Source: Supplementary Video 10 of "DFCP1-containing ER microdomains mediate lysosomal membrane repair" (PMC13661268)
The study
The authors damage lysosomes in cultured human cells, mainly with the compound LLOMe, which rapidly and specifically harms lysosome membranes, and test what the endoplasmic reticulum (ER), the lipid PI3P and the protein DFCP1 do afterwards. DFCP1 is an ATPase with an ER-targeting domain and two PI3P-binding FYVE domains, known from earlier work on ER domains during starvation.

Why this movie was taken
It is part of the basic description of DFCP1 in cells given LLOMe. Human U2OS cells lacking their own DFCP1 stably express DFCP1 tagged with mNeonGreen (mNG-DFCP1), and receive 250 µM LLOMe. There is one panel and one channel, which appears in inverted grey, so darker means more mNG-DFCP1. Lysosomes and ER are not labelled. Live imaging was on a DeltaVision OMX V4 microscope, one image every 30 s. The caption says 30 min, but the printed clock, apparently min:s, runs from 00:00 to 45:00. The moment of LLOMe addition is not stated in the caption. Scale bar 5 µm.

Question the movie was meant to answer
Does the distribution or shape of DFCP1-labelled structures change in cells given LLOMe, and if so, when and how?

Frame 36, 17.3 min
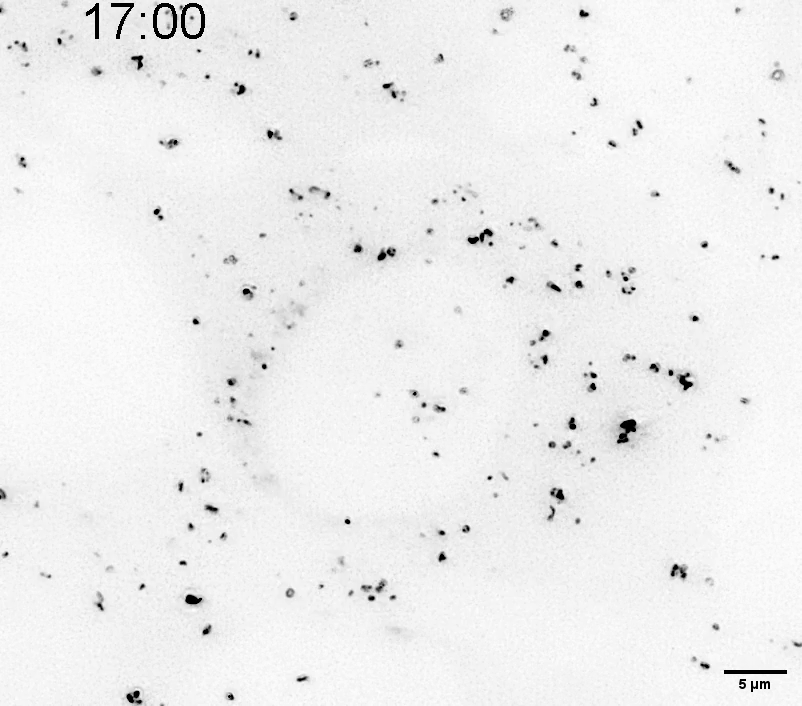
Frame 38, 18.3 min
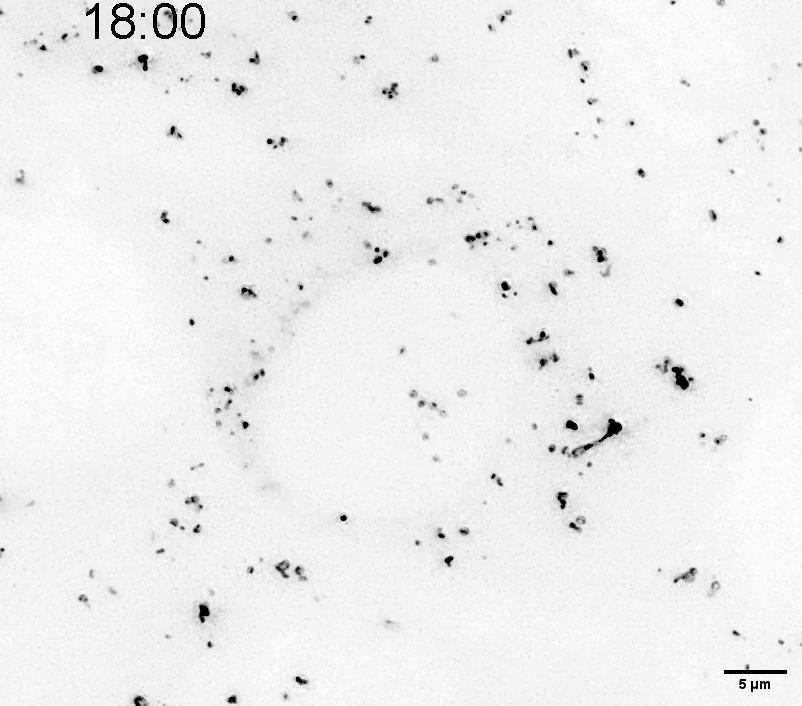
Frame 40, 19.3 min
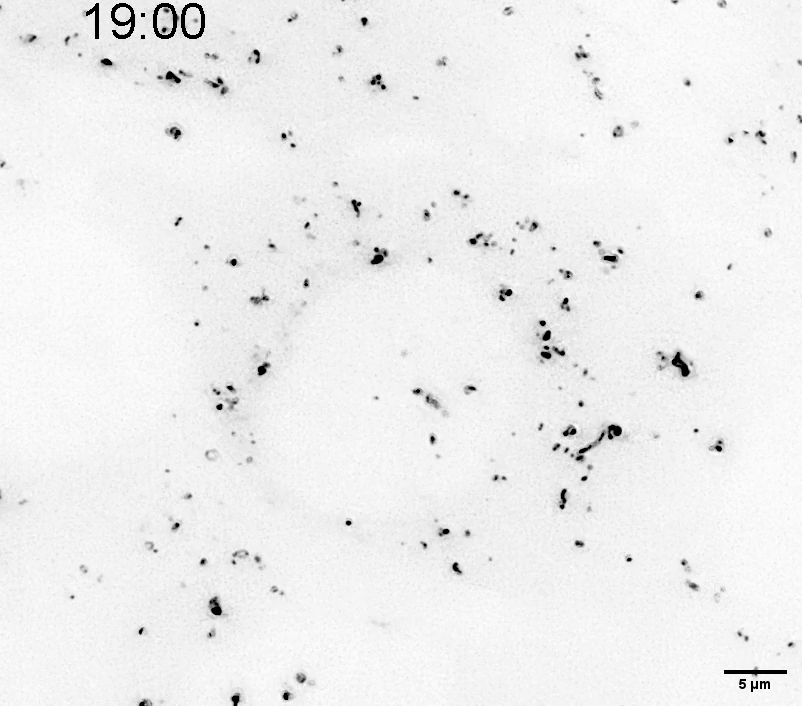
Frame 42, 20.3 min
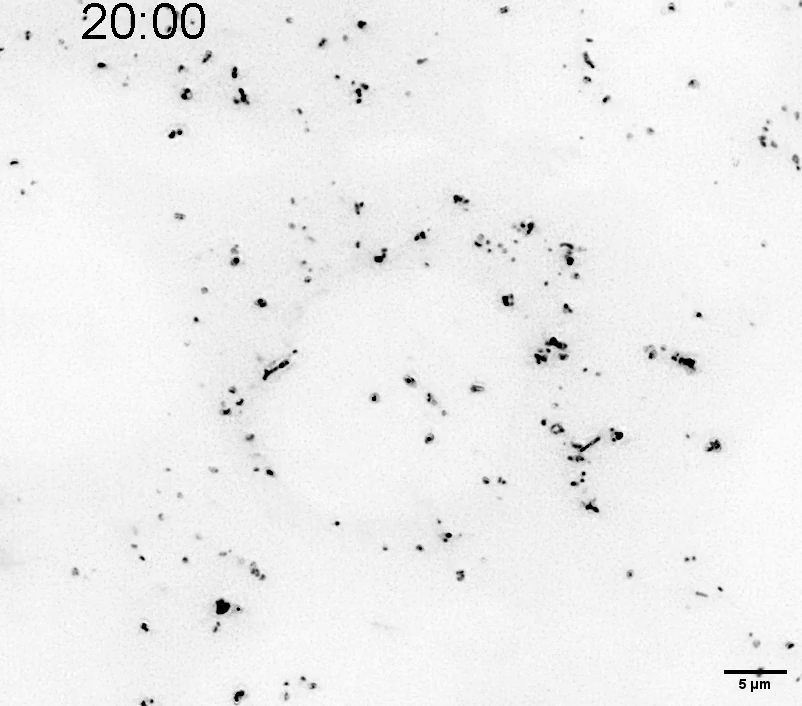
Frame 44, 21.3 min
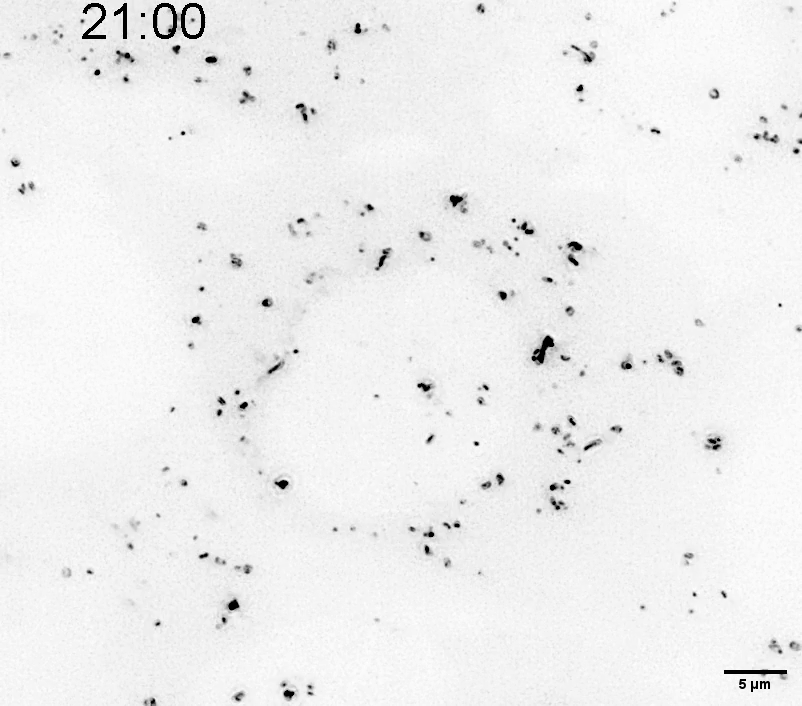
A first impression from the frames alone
A DFCP1-coated membrane is drawn out of a dense mass, thins at its neck and apparently separates. Seen: a side lobe at 17:30 becomes a tail about 4 µm long by 18:00. The link is very thin at 19:00 and absent at 19:30, and a rod lies apart from the parent at 20:00–21:00 before vanishing. This is the fullest sequence of elongation, neck and gap in the movie. Inference: DFCP1 marks membrane under tension that is then cut, and an ATPase on that membrane could contribute. The gap shows only absence of DFCP1, so an unlabelled bridge is possible.

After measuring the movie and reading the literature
A stretched DFCP1 patch splits, then fades
After lysosomes were damaged, one dense patch of the ER protein DFCP1 stretched into a tail, lost its visible link to the patch and then faded, an example of the "fusion and fission" the paper itself reports; whether a membrane was cut cannot be told.

The test that would decide this finding cannot be run: no ER or lysosome marker is present in this movie, so nobody can see whether a membrane bridges the gap.

What is seen is one complete event. About twelve minutes after the LLOMe card, a DFCP1 mass of about 3 µm² puts out a tail within one 30-s step. The joined object is 6.5-7 µm long in frames 38-39, narrows near the mass, and from frame 41 is two objects at ordinary thresholds. The gap reaches about 2 µm by frame 45. The parent loses signal as the tail appears, so label was probably moved into it, though saturation limits that sum. The first reader's observation stands, except that the link at 19:30 is weak and not fully absent.

Similar shapes recur. By eye, about 4 of 12 other elongated objects in this movie end as separate pieces. In the LLOMe panel of Video 15, 2 of 6 followed at 20-s steps stretch, thin or pale in the middle and become two. None matches the length of the target.

Whether this is cutting is untested. I favour stretching and then patchy loss of DFCP1 along a surface (inference, about 55%). A faint strand may remain in the gap of this one event, but it is near the compression floor. One bead elsewhere almost detaches and rejoins. On LAMP1- or galectin-marked lysosomes, DFCP1 patches join and break up on an outline that persists. One argument failed my own check: both pieces fade to 15-25%, but 11 of 24 other big masses also fall to half or less in about four minutes, 6 of them to a quarter. Fading therefore does not speak against fission, which I keep at about 30%. Damaged lysosomes do form tubules that undergo fission. Tension was not measured. A role for the ATPase cannot be judged: the published mutants persist longer and exchange more slowly, which fits turnover as well as cutting.

The source paper already states the behaviour for this same video: 'recurrent fusion and fission events', with 0.5-s imaging in Extended Data Fig. 2a. I could read only the legends. An ATPase-driven constriction role for DFCP1 was proposed earlier for omegasomes. What is left as new is the detail of one neck sequence, so I score it low.

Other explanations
1) Real fission of the DFCP1-bearing membrane (ER element, or lysosomal tubule with ER coat): about 30%. For: tail, neck, widening gap; 2 of 6 similar outcomes in Video 15; the authors use 'fission'; LLOMe-damaged lysosomes form tubules that undergo fission. Against: no membrane marker; possible residual strand; the rod does not depart; the known tubules were mostly studied at 2 h with LRRK2 expressed, this event is about 12 min after the LLOMe card.
1a) Cutting by DFCP1's own ATPase, a part of 1: about 5%. No ATPase-mutant movie exists in the set. Published mutants persist longer and recover less in FRAP, which fits turnover as well as cutting.
2) Separate labelled vesicles that lined up and parted: about 10%. For: small puncta near the tail tip in frames 37-39, beaded tail. Against: one object at thresholds up to 60 for three frames.
3) Rotation or local z-movement of a curved sheet or rod: about 5%. Against: focus width elsewhere unchanged, but local depth is not measured.

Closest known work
PMC13661268 (source, opened): nearest. Same cells and video, recurrent fusion and fission stated. What is left is only the detail of one neck-and-gap sequence.
PMC10329651 (opened): DFCP1 as a dynamin-related ATPase needed to constrict large omegasomes in starved U2OS cells, with ATPase mutants compared to stalled dynamin necks. Same protein and same constriction idea; differs in stimulus and in ring shrinkage in place of a drawn-out tail.
PMC12459091 (opened): LLOMe-damaged lysosomes in U2OS extend JIP4/RILPL1 tubules that undergo fission; differs in markers and in time (2 h); no DFCP1 in the passages read. It cites PMC9634967 on the ER's part in this, which could not be opened.
PMC5412567 (abstract only): ER contacts promote endosomal tubule fission.

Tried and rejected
General focus loss, bleaching, drift and repeated frames as the cause of the gap. A ring test for halo, possibly biased by the adjoining rod, was replaced by neighbour pairs. A two-walled hollow rod: visible by eye but the dips are too shallow to claim. Fading of both pieces as evidence for disassembly: withdrawn, since 11 of 24 other big masses also fall to half or less. Very thin lines at the left edge in frames 87-91 were left uninterpreted. Literature searches found no other DFCP1 and lysosome-damage paper.

